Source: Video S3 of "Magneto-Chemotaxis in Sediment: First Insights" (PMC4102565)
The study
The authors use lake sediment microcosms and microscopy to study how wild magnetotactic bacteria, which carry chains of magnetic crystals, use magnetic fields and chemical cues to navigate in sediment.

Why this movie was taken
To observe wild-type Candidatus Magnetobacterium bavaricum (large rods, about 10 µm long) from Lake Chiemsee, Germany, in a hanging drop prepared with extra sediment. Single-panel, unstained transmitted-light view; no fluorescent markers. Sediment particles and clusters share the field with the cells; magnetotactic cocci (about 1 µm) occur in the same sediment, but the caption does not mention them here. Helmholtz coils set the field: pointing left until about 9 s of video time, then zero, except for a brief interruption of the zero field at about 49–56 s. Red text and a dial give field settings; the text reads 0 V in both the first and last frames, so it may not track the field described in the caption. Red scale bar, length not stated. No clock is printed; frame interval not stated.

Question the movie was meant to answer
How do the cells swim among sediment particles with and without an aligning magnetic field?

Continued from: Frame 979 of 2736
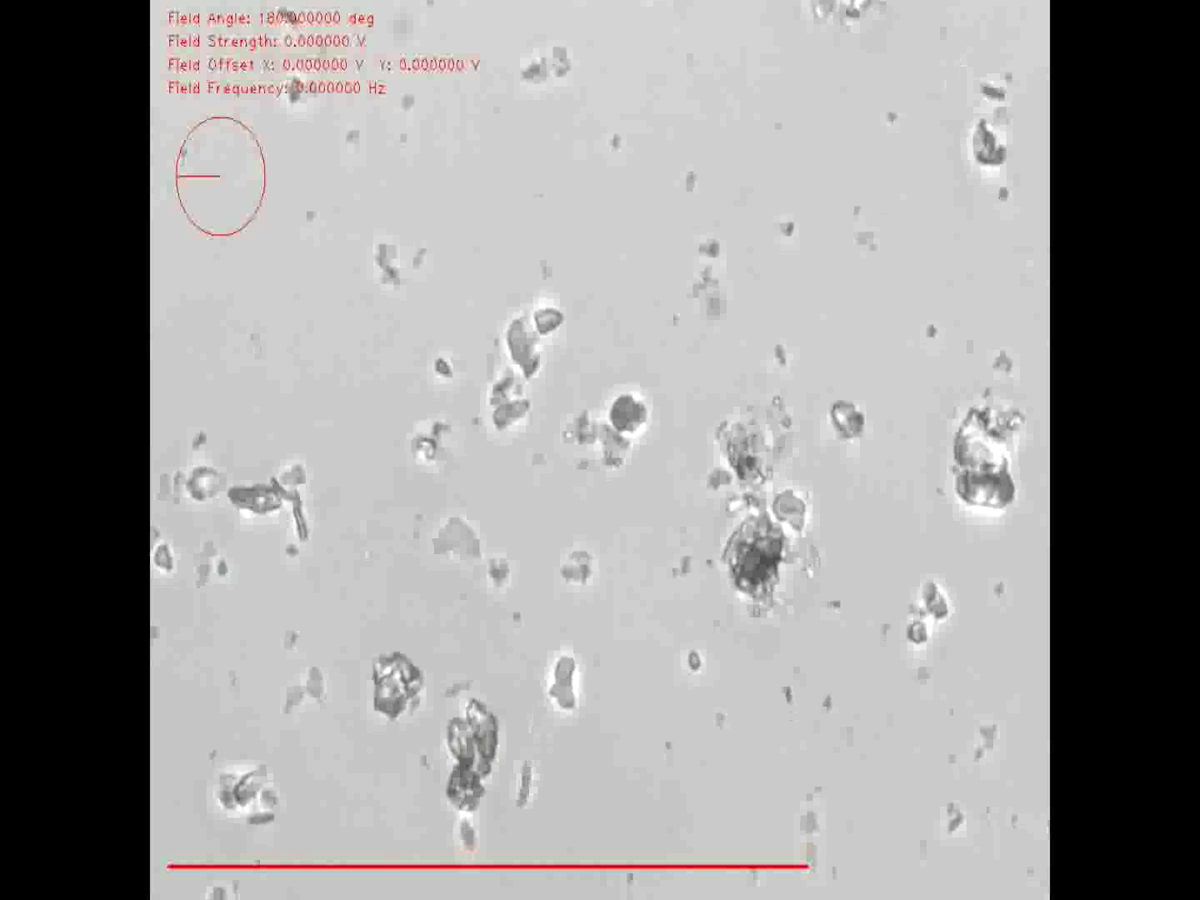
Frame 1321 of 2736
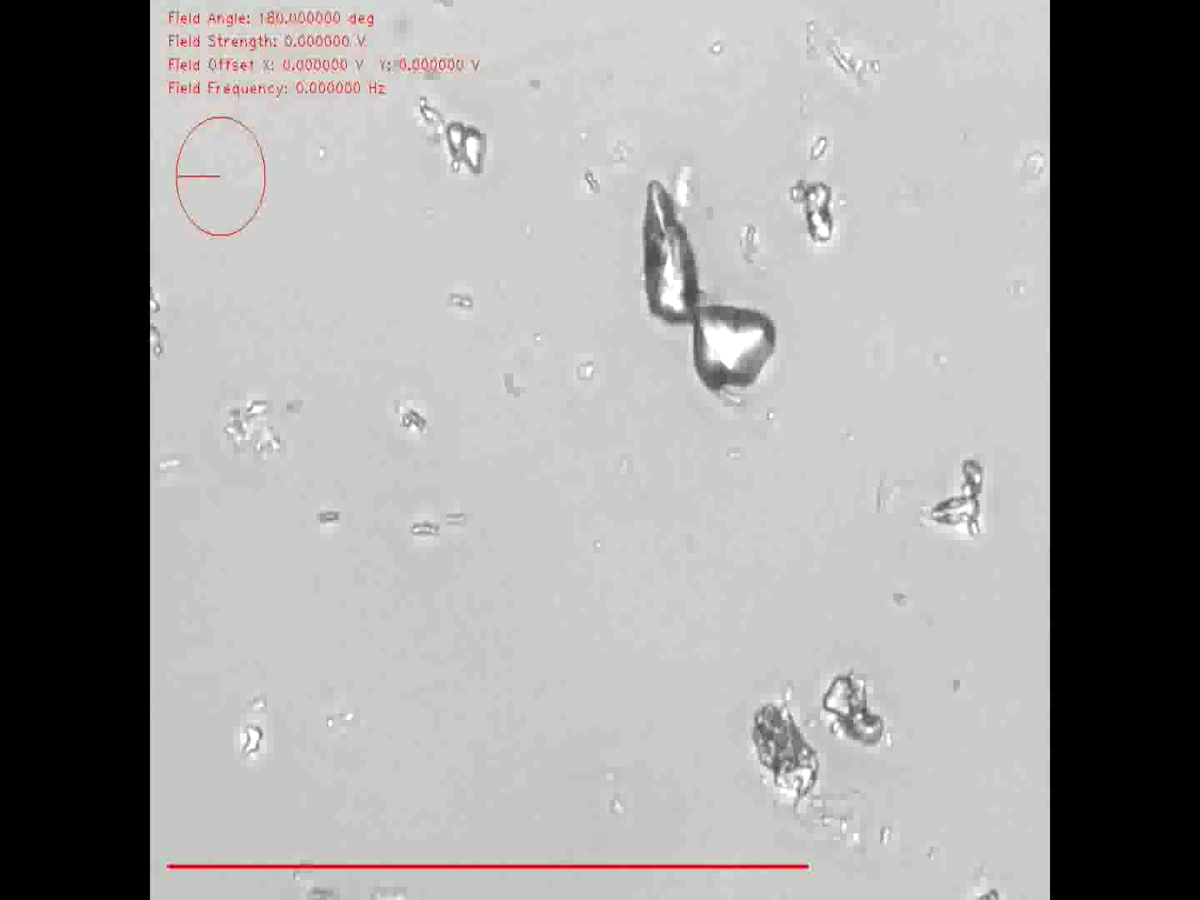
Unguided swimming continues, and then rods fall back into magnetic alignment. At first, a small body swims up to a compact aggregate, pauses at its edge, slides along its margin and leaves on the far side, so contact can steer a cell round an obstacle instead of turning it back. After a stage move, a rod enters open water nearly parallel to the old field axis, stops, runs steeply off it, then turns sharply and returns obliquely before backing once more. No obstacle is visible in focus at most of these turns, so they may be spontaneous flagellar reversals, or contacts with a surface above or below the focal plane.

In the last two seconds or so, beside a pair of large bright grains, the bodies that can be followed nearly all travel in the old field direction along its axis. This order fits the brief field return in the caption, at an assumed 25 frames per second, although the field readout is unchanged. Just before the stage moves there, headings were still mixed, but the moves hide exactly when guidance resumed.

One dark, parallel rod-like body holds its place and angle, so it is probably debris or a stuck cell and says nothing about the field. A faint rod beside another parallel rod moves slowly the other way while still parallel, so alignment again fixes the axis more firmly than the direction.

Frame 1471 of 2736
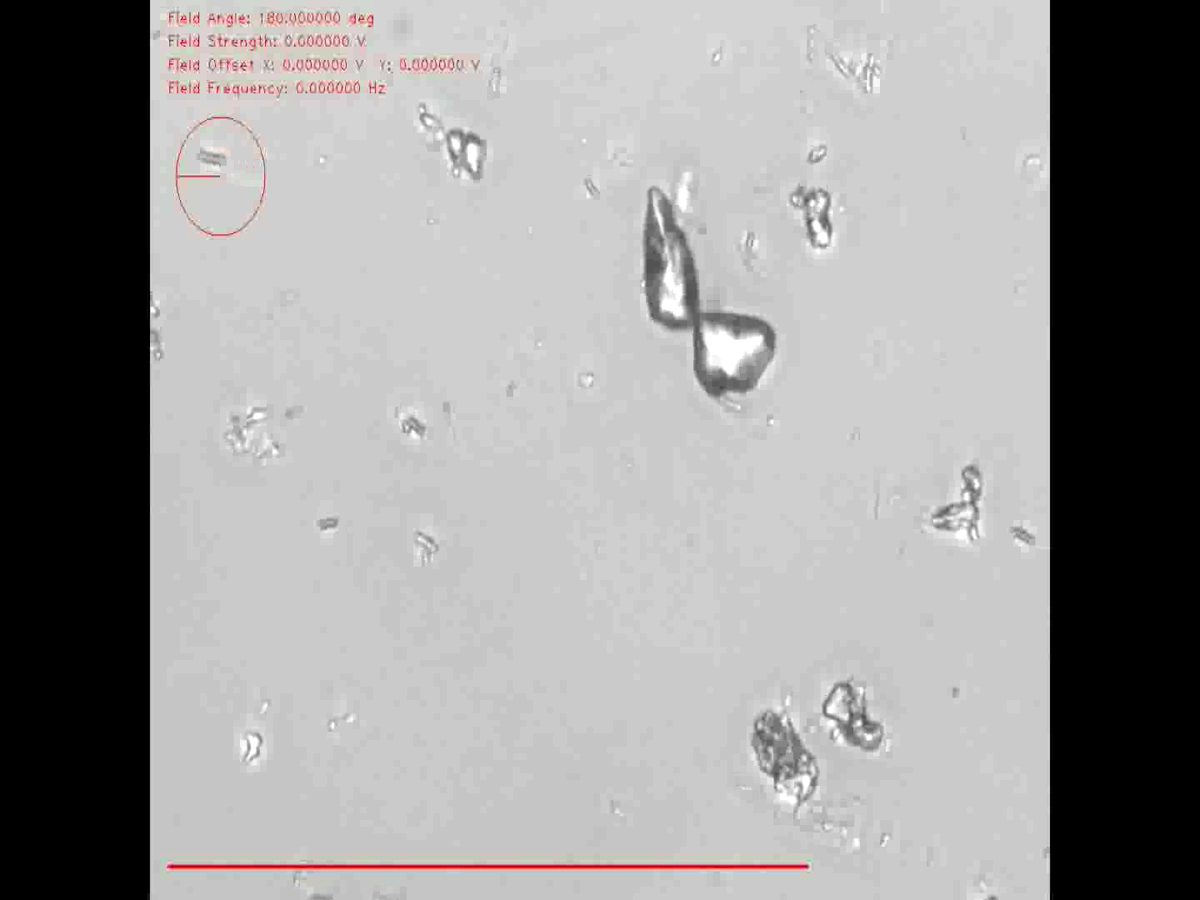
The rods clearly regain magnetic guidance and then lose it again, matching the caption's brief field return. Early on, one rod swims about nine body lengths along the field direction, its body parallel to the axis. A second emerges on the far side of the paired bright grains, having passed over or under them. Small bodies, perhaps cocci or defocused rods, travel the same way at a steady pace past fixed sediment, so flagellar thrust with a shared magnetic heading explains this better than drift.

The order then breaks down. The leading rod stops advancing, tilts and later leaves view obliquely. The rod from the bright grains keeps swimming but swings clearly off the axis, and one small body swerves steeply off its straight path. At an assumed 25 frames per second, these turns come within about two seconds of the stated 56 s.

A faint rod first backs slowly against the common direction while still parallel, then returns obliquely beside a neighbour, which also turns. Alignment fixes the axis, but flagellar reversal could set direction along it. The stuck rod alongside barely turns, a useful control.

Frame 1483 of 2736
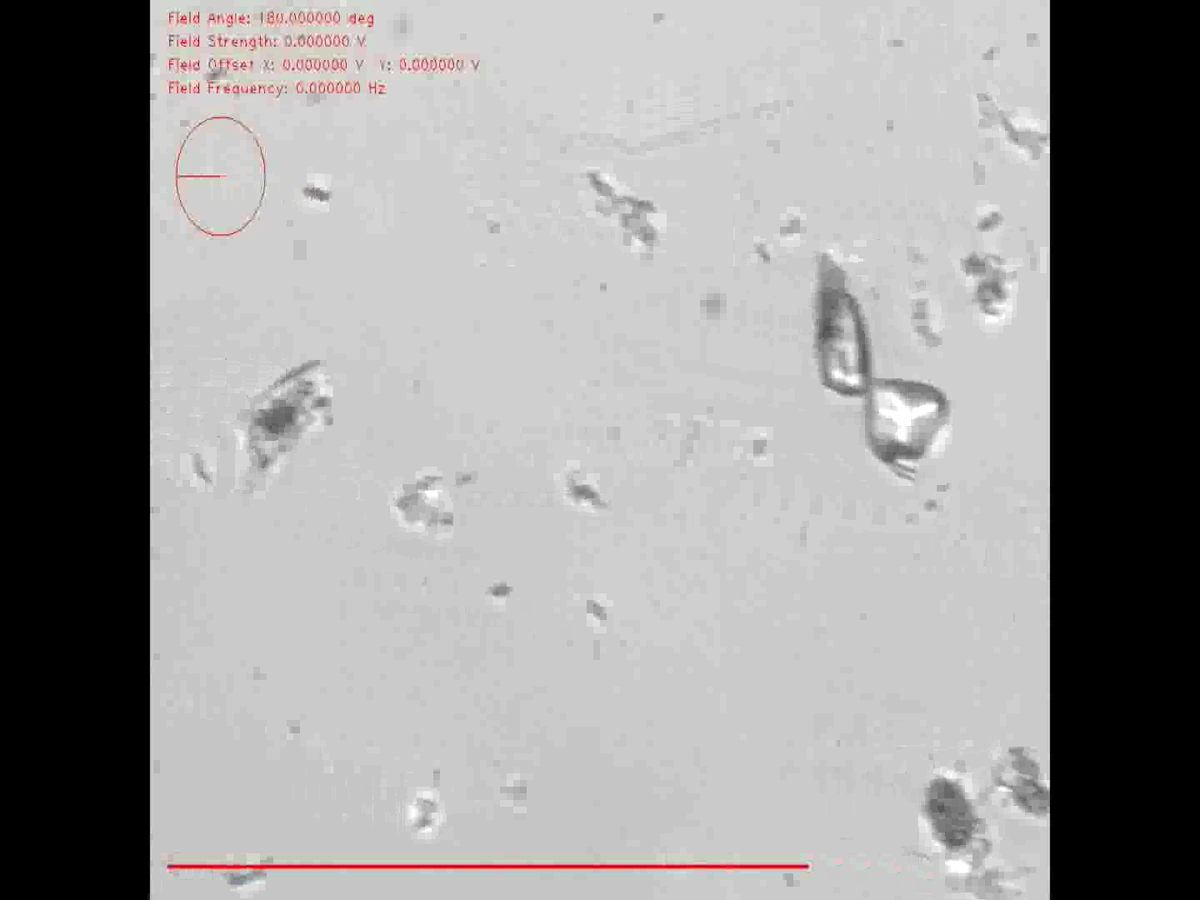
Swimming continues without magnetic guidance, now less strictly along the old field axis. The rod that had emerged beside the bright grains travels on: measured against the grains, it advances about two to three body lengths, tilting off that axis, its body roughly along its path. The earlier leading rod has already left view. Flagellar thrust probably drives the survivor, and without restoring torque its new heading can persist.

Of the paired rods, one turns steep and separates across the old axis before being lost from view, while its neighbour stays. The nearby stuck rod keeps its place among the sediment, so flow cannot explain the separation; swimming is likely, though free turning and sinking remain possible.

The stage and focus both shift, so darker or newly visible bodies need not be arrivals.

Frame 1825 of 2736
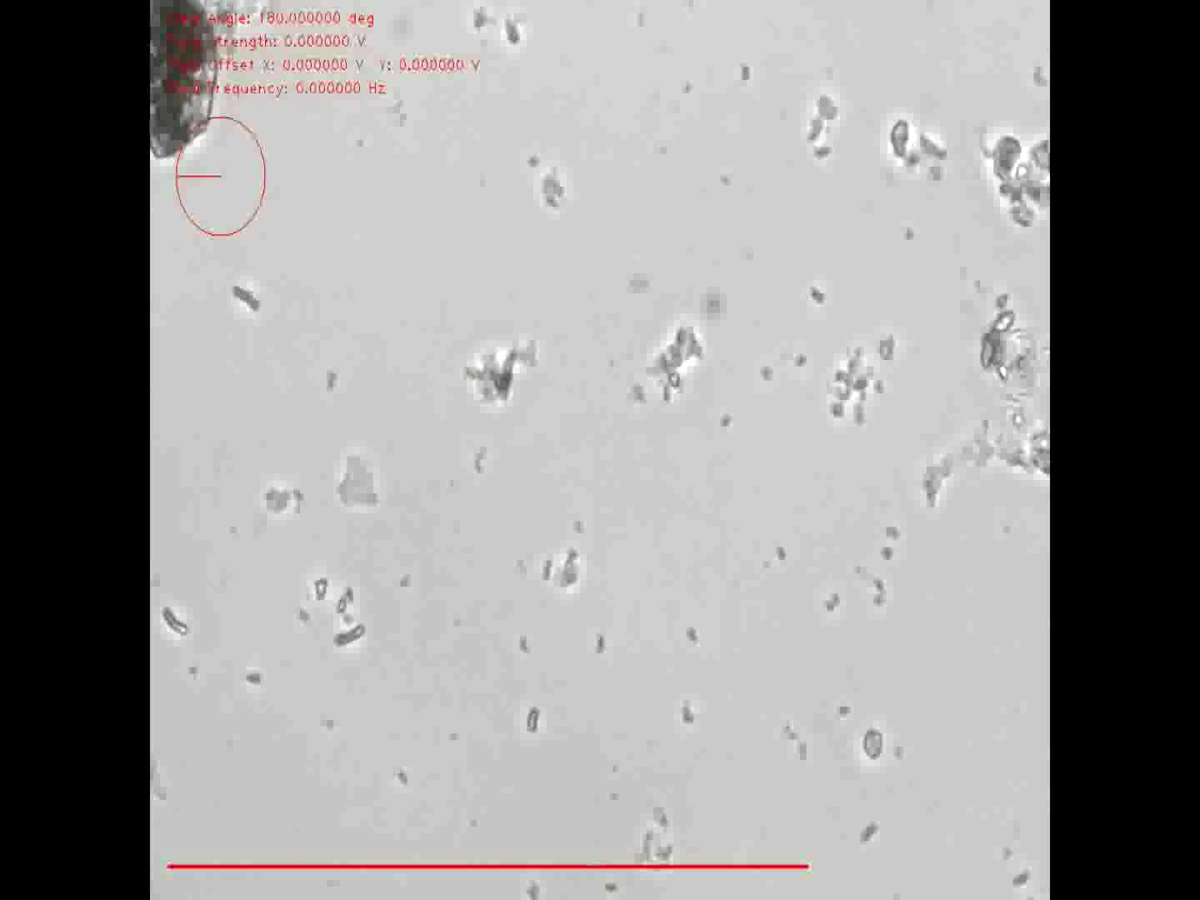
Cells keep swimming at zero field, with no shared heading. Measured against fixed grains, one rod leaves on a fairly straight oblique run of about eight body lengths. Another starts steeply oblique beside an elongate particle and curves until it lies near the old field axis, covering about fifteen lengths. Smaller bodies, half a rod's length or less, trace arcs in open water, and one curves round the edge of that particle, staying close to its margin. Their paths cross at many angles while the sediment stays put, so flagellar thrust explains them and flow does not. Without torque, a heading lasts only until a curve or contact changes it.

After further stage moves, another rod runs obliquely for about nine lengths at an even pace, passing close to a motionless rod without slowing or turning. That resting rod lies nearly parallel to the old axis yet never moves, so its angle is no evidence of guidance. Several other oblique or parallel bodies also keep position and angle: idle cells, stuck cells or debris.

In the paired-grain area the stuck rod holds its place before leaving view. Rods in the final area point variously, but their motion is still unknown.

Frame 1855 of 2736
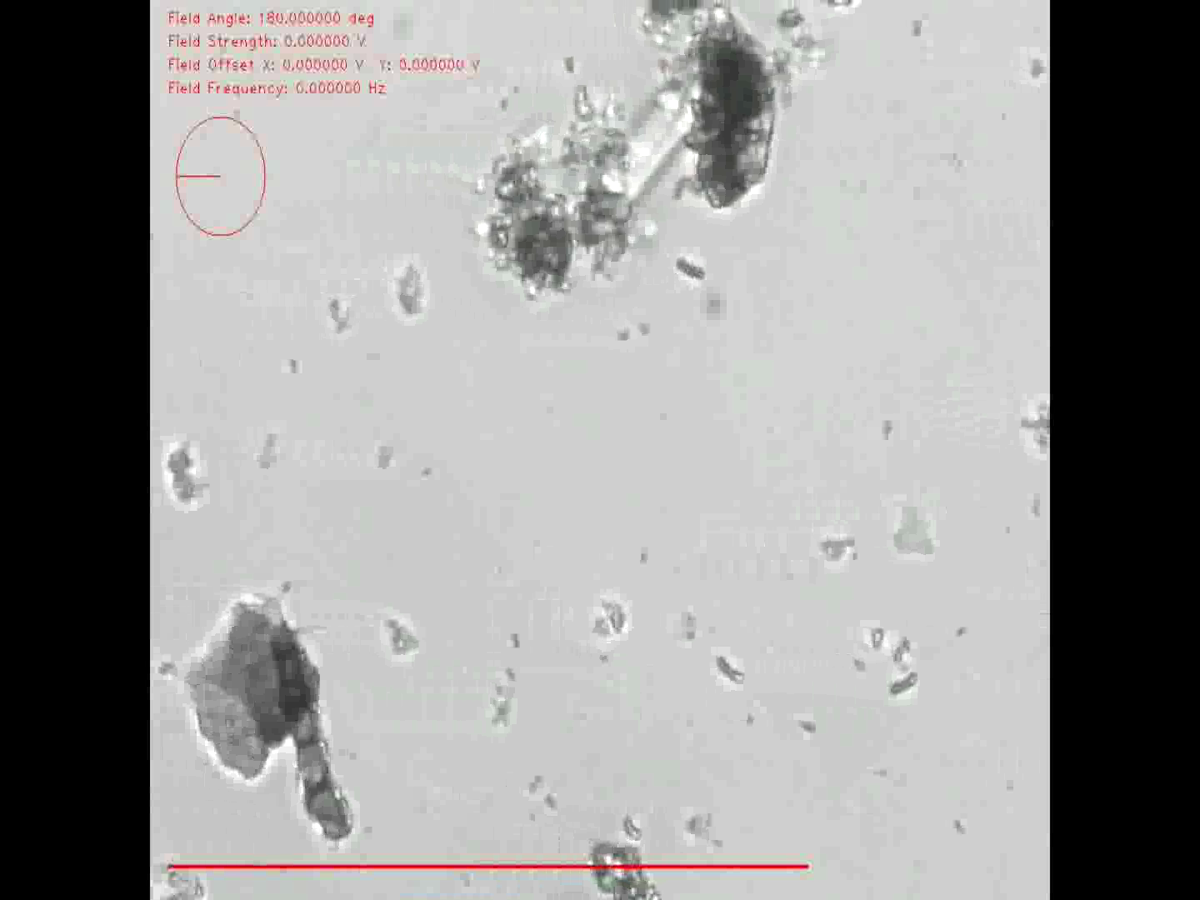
One rod is swimming freely at zero field, while two similar rods below it are idle, stuck or debris; the last note left their motion open. Measured against the pale flake, to discount the stage move, the free rod advances about five body lengths, at a nearly even pace of under one length per sampled step. The two other rods keep both place and angle beside the same grains, so bulk flow cannot explain its travel; flagellar thrust can.

Its path is almost straight, roughly a third of a right angle off the old field axis. A straight run therefore does not by itself show magnetic guidance: a long rod resists thermal turning and can hold a heading briefly. Its body tilts steeper and shallower about that path, perhaps the wobble of helical swimming, though sampling is too coarse to confirm this.

The rod nears a large sediment aggregate without visibly slowing or turning, giving no sign yet of a response before contact.

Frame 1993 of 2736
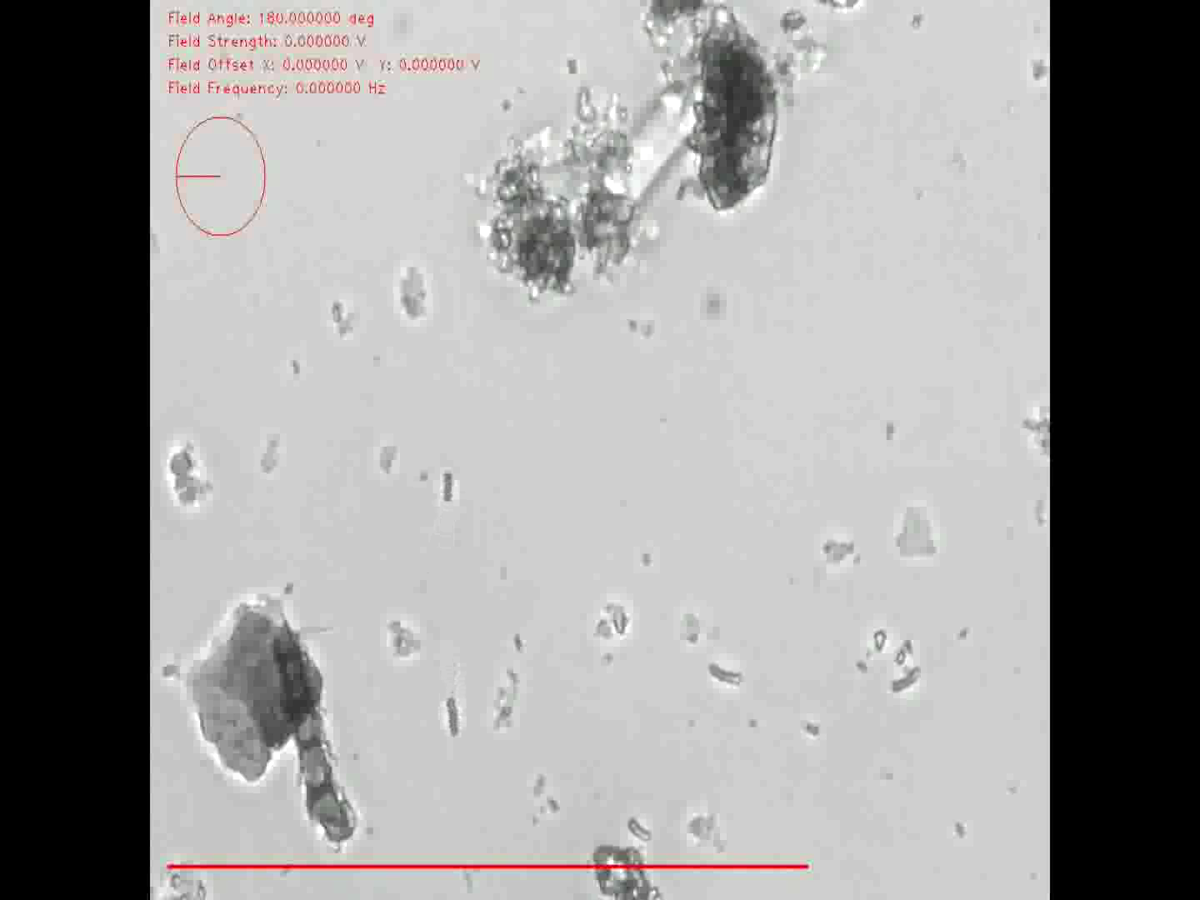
A rod reaches a large aggregate and turns away from it onto a new heading. It swims into the fringe of the aggregate, is partly hidden among the fragments for about half a second at an assumed 25 frames per second, and emerges a little further along the edge, heading away at roughly a right angle to its approach. The short gap, the matching position and the lack of another rod there make this almost certainly the same cell. Contact, a flagellar reversal or a chemical response could have turned it; the turn itself is hidden. With no field to restore the old heading, it swims on for more than ten body lengths, roughly perpendicular to the former field axis, its body along its path.

A second rod approaches from the opposite direction. The two pass side by side about one body length apart, and both continue on nearly unchanged lines, so they neither collide nor turn each other. Sediment stays in place, so bulk flow cannot explain the opposed travel; flagellar thrust can. Their shared axis is probably chance.

One of the rods lying beside grains below slowly swings in place, so it is probably idle or loosely held rather than rigidly stuck.

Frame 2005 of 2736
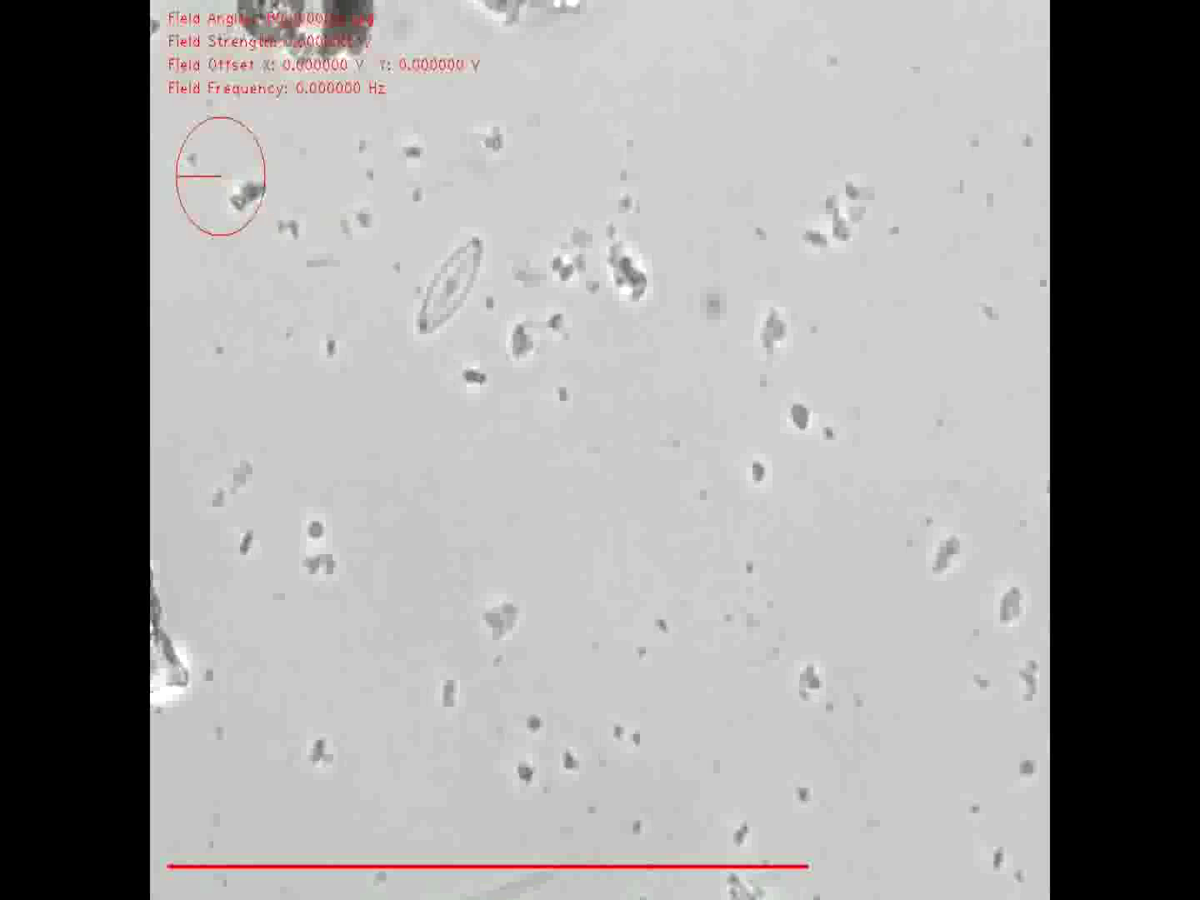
One rod probably swims briefly along the former field direction and then slows, though the field should still be zero at this point. The stage moves to sparser sediment, where the two rods seen meeting earlier are lost from view. Measured against a neighbouring grain, one short rod advances about two body lengths, nearly parallel to the old field axis. Most of this comes in the first sampled step, and it tilts slightly as it slows. Nearby grains keep their spacing, so flagellar thrust explains the motion better than drift, although image compression makes the starting position less certain.

A single heading along the old axis does not show renewed guidance: several rod-like bodies nearby lie steeply across it and keep their places, so they are idle, stuck or debris. The slowing may be a flagellar pause, surface drag or the start of a turn. The spindle-shaped outline nearby is probably a diatom's silica shell, a common lake-sediment grain and a passive obstacle here.

